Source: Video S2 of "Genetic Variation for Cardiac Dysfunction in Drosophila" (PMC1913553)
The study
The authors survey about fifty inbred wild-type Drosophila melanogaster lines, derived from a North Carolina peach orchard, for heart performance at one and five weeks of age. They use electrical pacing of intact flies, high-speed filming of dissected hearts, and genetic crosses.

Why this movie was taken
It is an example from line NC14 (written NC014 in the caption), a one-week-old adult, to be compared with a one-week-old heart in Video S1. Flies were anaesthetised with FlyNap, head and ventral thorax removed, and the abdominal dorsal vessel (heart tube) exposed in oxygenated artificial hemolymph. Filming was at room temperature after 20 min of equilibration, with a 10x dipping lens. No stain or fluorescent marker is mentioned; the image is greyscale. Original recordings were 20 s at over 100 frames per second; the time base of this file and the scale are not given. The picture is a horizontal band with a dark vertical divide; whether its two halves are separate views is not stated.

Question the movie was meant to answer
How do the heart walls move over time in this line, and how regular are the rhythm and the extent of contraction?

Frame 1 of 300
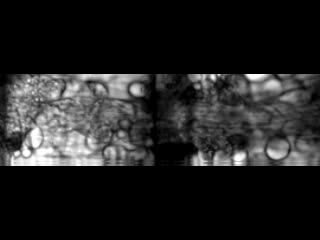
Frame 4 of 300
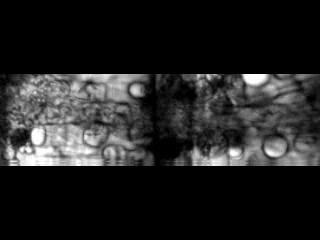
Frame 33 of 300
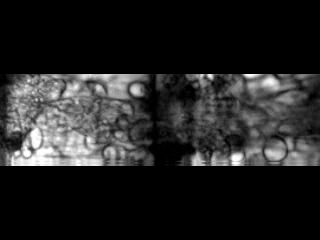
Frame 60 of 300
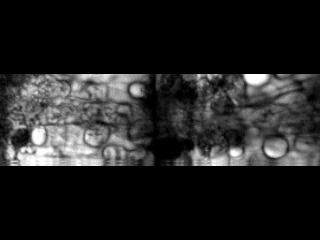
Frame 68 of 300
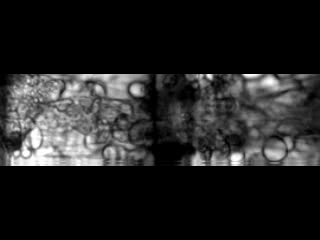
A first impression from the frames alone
One heart switches between two beat modes with opposite activation direction and very different rates. Seen: in slow beats (peaks about 4, 60, 88, 115, 208, 260, 288) the tissue beyond the divide moves first and is drawn away from the clear-walled half. In rapid beats (14-25, 126-162) and the single beat at 230 it is drawn toward that half. The large round body beyond the divide supports this: it is displaced away from the clear-walled half in frames 1 and 86, and toward it in 18, 129, 137 and 154. Slow beats are about 26-28 frames apart, run beats 6-7. Known: fly hearts can alternate anterograde and retrograde beating. Inference: what would be scored as arrhythmia in this line may be largely switching between two sites that are each fairly regular. An irregularity index that ignores direction would mix the two.

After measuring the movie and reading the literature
One fly heart beats from either end
In one arrhythmic fly heart, slow single beats begin on one side of the filmed tube and fast bursts begin on the other, so much of the irregular timing in this clip comes from switching between two opposite contraction patterns.

The fly heart is a tube whose contraction can sweep either way. The first reader claimed that this NC14 heart uses one direction for slow beats and the other for rapid ones. What cannot be tested here should come first: there is one heart, no head mark, no electrical or calcium signal, and a file slower than the original recording. Which sites drive the beats is therefore inference.

The two patterns themselves are seen. Of 18 beats, seven are slow and eleven are of a fast mode, one of these isolated. Clustering the motion sequence of each beat, blind to rate and label, recovers the division in 17 of 17 beats, leaving out the first, which the file truncates. In early wall closing the right side leads in the slow beats and the left side in the fast-mode ones. Over 120 analysis settings, the six complete slow beats all keep their sign in 110 and the eleven fast-mode beats in 115. The normal heart of Video S1 shows one sign in 72 of 72 beats. The isolated beat at frame 227 starts nearly relaxed and follows the fast pattern in every setting, so direction is not just a by-product of rate; but it is a single beat.

Some measurements weaken the claim. At half closing the slow lead is unreliable, with all six negative in only 54 of 120 settings, so slow beats may be nearly simultaneous with an early right end. The first slow beat is ambiguous. The round-body marker is clean in only one of eleven fast-mode beats. A cruder onset measure gave mixed signs within runs.

Within modes the rhythm is fairly regular: 6.0 +/- 0.7 frames between fast beats (n=8) and 27.7 +/- 0.9 between adjacent slow ones (n=3), against 16.7 +/- 13.0 overall. Pauses of 30, 35 and 45 frames after 1, 3 and 7 fast-mode beats hint that the fast site suppresses the slow one.

The best explanation is competition between opposite pacing ends, possibly provoked by dissection or anaesthetic. It cannot be extended to the line: the paper's pooled NC14 histogram has one broad peak, not two. Figure 2A does plot NC14 switching from sparse beats to a fast train, but each trace is one pixel column and the text never mentions direction. Alternating direction is known in flies and scored in mosquitoes with nearly equal rates. What remains new is a beat-by-beat switch with a 4.6-fold interval difference in one arrhythmic heart, a caution for direction-blind scoring.

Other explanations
1. Slow beats are near-simultaneous with an early right end; only fast beats clearly propagate. Fits the weak 50% lags. Against: far-right lead and far-left lag in 6/6 slow beats from rest and early-phase lag in 110-116 of 120 settings. Still two patterns, but not full reversal. ~10%.
2. Incomplete relaxation in runs alone displaces the markers. True for single frames and for the body marker in 10 of 11 F beats. Against: the lone beat at 227, near rest (n=1), and wall-closing order. ~4%.
3. Tugging by body-wall, alary or gut muscle. Against: wall closing itself changes order and every event is a full contraction. ~2%.
4. Flow, codec or frame-rate artefact. Against: independent measures agree, blind clustering 17/17, constant sign in Video S1. ~2%.
5. Cause: dissection damage, FlyNap or a failing preparation rather than genotype. Does not dispute the reversal and cannot be excluded from one heart.

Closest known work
Nearest opened: PMC3713048 (passages), mosquito hearts scored by direction; about 11 reversals per minute, direction rates differing by 0.07-0.19 Hz, FlyNap shifting the balance of directions. Same: rate scored by direction. Differs: species, near-equal rates, bouts lasting seconds.
PMC12965717 (opened): states that the fly heart alternates retrograde and anterograde beats, citing Dulcis & Levine 2005. Same: two directions in the adult fly. Differs: its arrhythmia index ignores direction.
PMC4087024 (passages): conical chamber as putative pacemaker for retrograde flow; counts ectopic beats and asystoles, no direction per beat in the passages read.
PMC6725498 (Dulcis & Levine 2005): not openable; probably the closest, so novelty is limited by this.
PMC5459509, PMC6447591, PMC10130661: passages only, no direction scoring found.
Left as new: beat-by-beat switching with a ~4.6-fold difference in interval inside one arrhythmic wild-derived heart.

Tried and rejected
Half-rise timing on distance from the resting image gave inconsistent signs inside runs (R-L onset +0.95 to -1.74), because beats start from partial contraction and the far right band is confounded; this measure does not support the claim and was replaced by wall closing. Its relaxation times put the right side later in slow beats (+1.1 to +1.65) and inconsistent in runs. Rest-referenced slopes for the first beats of runs were weak (r 0.18, 0.30; lone beat r 0.52). Closing lag at 50% is not robust for slow beats. My earlier statement that no fast-mode beat shows a rightward body step was wrong and is withdrawn. Left-body and upper mid-tube template tracks had minimum correlations of 0.51-0.52 and were not used. The Mann-Whitney p of 6e-5 treats beats of one heart as independent and is not offered as evidence. Orientation could not be read from the frames. Ten searches covered the open collection only.

